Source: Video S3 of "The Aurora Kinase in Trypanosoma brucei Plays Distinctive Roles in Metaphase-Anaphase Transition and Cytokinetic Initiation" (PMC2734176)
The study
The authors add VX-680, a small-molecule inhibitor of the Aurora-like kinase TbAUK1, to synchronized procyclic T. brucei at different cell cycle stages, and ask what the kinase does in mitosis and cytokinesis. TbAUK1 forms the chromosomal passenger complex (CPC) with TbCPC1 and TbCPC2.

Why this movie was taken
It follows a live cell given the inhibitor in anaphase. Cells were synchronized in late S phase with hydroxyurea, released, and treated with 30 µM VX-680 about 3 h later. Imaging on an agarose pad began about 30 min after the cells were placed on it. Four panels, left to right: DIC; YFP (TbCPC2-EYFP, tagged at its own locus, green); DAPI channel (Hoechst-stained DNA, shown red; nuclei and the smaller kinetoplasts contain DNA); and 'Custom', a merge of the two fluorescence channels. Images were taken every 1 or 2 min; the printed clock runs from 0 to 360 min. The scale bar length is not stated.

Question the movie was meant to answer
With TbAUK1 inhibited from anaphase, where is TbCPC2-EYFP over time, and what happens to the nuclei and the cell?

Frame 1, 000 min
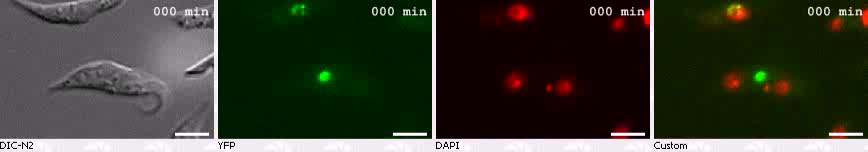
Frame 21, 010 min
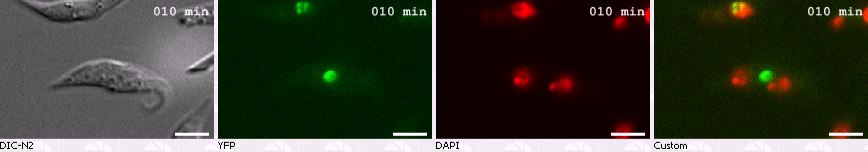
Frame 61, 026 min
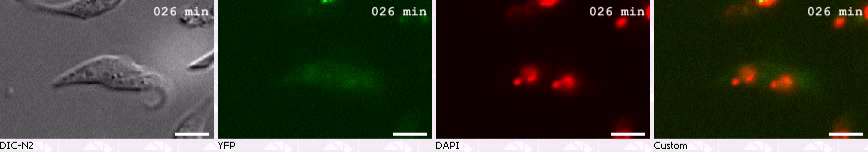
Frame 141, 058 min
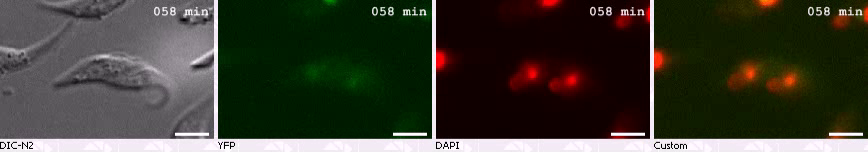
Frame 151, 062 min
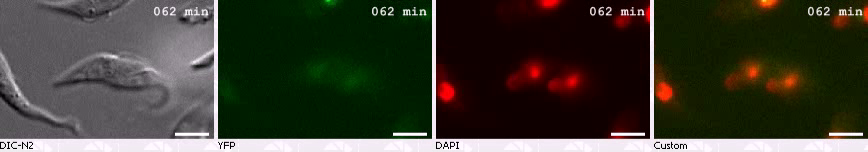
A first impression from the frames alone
TbCPC2 gathers briefly and diffusely at the anterior end, then is lost without condensing or moving. Frames: the midzone focus is intact at 10 min and gone by 22 min. The notes record a diffuse patch ahead of the anterior nucleus, strongest at 16-20 min, which fades without becoming a spot. Established: the untreated complex condenses at the new FAZ tip and travels with the furrow. Inference: recruitment to the anterior end may survive TbAUK1 inhibition while stable retention fails. That would split the relocation into kinase-independent arrival and kinase-dependent anchoring. A thicker part of the cell filled with released protein is the main alternative.

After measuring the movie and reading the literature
Brief anterior glow as drug-treated midzone complex disperses
In one dividing trypanosome with its Aurora kinase inhibited, a division protein left the spindle middle, flooded the cell and was locally brightest near the front end at four time points before gathering in the nuclei, and the movie cannot tell weak, failed docking from loose protein filling that part of the cell.

The test this finding most needs, a cytosolic volume marker, does not exist for this movie, and the nearest substitute did not support transient recruitment. Dividing the anterior signal by cytosol elsewhere in the cell gives 1.96 at 14-20 min, 1.76 at 22-32 and 1.89 at 34-50. There is also no FAZ marker, and only one anaphase-treated cell.

What is seen is solid. With TbAUK1 inhibited, TbCPC2 leaves the midzone and the whole cytoplasm brightens. At 4 of 4 time points from 14 to 20 min the cell has a local maximum ahead of the anterior nucleus. The signal there doubles from 19 at 12 min to 33-41, then falls unevenly to about 25. The patch is about 12 px wide, where the midzone remnant and a kinetoplast are about 5, so it never condenses. One of the four points coincides with another cell touching the anterior end.

Two readings remain. Released protein filling the anterior cytoplasm explains why posterior cytosol doubles in the same step, why all cytoplasm declines together, and why the peak fades as the neighbouring nucleus fills. Weak docking explains why the cell's own later profile, even after matching focus, leaves an excess of 8-11 units at all four points, above every control region and mostly gone by 24-28 min, though it reappears at 26. The earlier profile gives an excess too, but one that lasts to at least 26 min, which weakens the claim of a short-lived event. I favour filling at about 60%; docking without retention has about 25%.

Untreated S1 shows successful recruitment: a faint spot that starts while the midzone is bright and exceeds 7 times cytosol by 51 min. The treated cell stays near 2. Metaphase-arrested S2 shows no patch by eye.

The proposed split into kinase-independent arrival and kinase-dependent anchoring is untested. Figure S7 weakens the anchoring half: a cell given the drug at 4 h keeps an anterior CPC line an hour later. Figures 4 and S6, the matching fixed series, show midzone then nuclei, but hourly. Figure S2 shows the untreated course.

The nearest published result is that TbAUK1 activity maintains CIF1 at the new FAZ tip from late anaphase, with TbAUK1 in the nucleolus when CIF1 is lost. What remains new is a minutes-long cytosolic stage with an anterior maximum, in one cell.

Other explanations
1) Weak, transient docking at the new FAZ tip without kinase activity (about 25%). For: template excess at 14-20 min; it starts while some midzone focus remains, as in S1; position 1.33-1.41 of the posterior-to-anterior nuclear axis, near S1's about 1.25-1.33 (worked). Against: about 12 px wide, near-constant cytosol ratio, early-template excess not transient, no FAZ marker, one cell. Against the anchoring half: in Figure S7 one cell given drug at 4 h still has a clear anterior CPC line 1 h later, so inhibition does not by itself strip CPC already sent there.
2) Incomplete inhibition allowing a failed normal relocation (about 10%). For: the paper reports that cells treated at 4 h complete transfer. Drug action in this cell is not measured.
3) Focus change (under 3%): the excess survives focus matching, and Hoechst sharpness is equal at 20 and 24 min while the patch falls 41.8 to 26.2.
4) Passing cell (under 2%): overlaps at 20 min only; the patch precedes it.
5) Compression, duplicates, bleaching (under 1%): four separate clock times, rise before fall; frame 1 is blocky and not relied on.

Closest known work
Nearest: PMC9532997 (passages read). Two-hour Hesperadin lowers 2N2K cells with CIF1 at the new FAZ tip from about 95% to 67%; in cells that lost it TbAUK1 is in the nucleolus. It concludes TbAUK1 activity maintains CIF1 at the tip from late anaphase, not its earlier targeting. Same: loss from the tip with nuclear return under inhibition. Different: fixed cells, CIF1 and TbAUK1, no transient CPC arrival in the passages read.
PMC2734176 (source; passages and figures): midzone loss and nuclear return.
PMC2396291 (passages): TbAUK1 RNAi leaves KIN-A/B and CPC1/2 diffuse in nuclei of cells arrested before relocation.
PMC2583928 (passages): normal CPC relocation, live.
PMC10987093 (passages): CPC and KIN-A/B at the new FAZ tip from late anaphase.
PMC10827227 (passages): analogue-sensitive TbAUK1, metaphase arrest.
Left as new: only the minutes-long cytosolic stage with an anterior maximum, in one cell.

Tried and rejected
Halo-corrected ratios after about 60 min are unstable (-126 to +77); raw ratios kept. The inter-nuclear reference before 14 min is contaminated by the midzone focus. Patch Gaussian fits at 10 min and from 22 min give no usable peak. Mass balance rejected because the focus saturates. S1 tip ratios before 18 min are unreliable (moving tip; one early value of 1.81). Focus and the passing cell tested and rejected as sole causes. Absolute sizes not given: scale bar length is not stated.

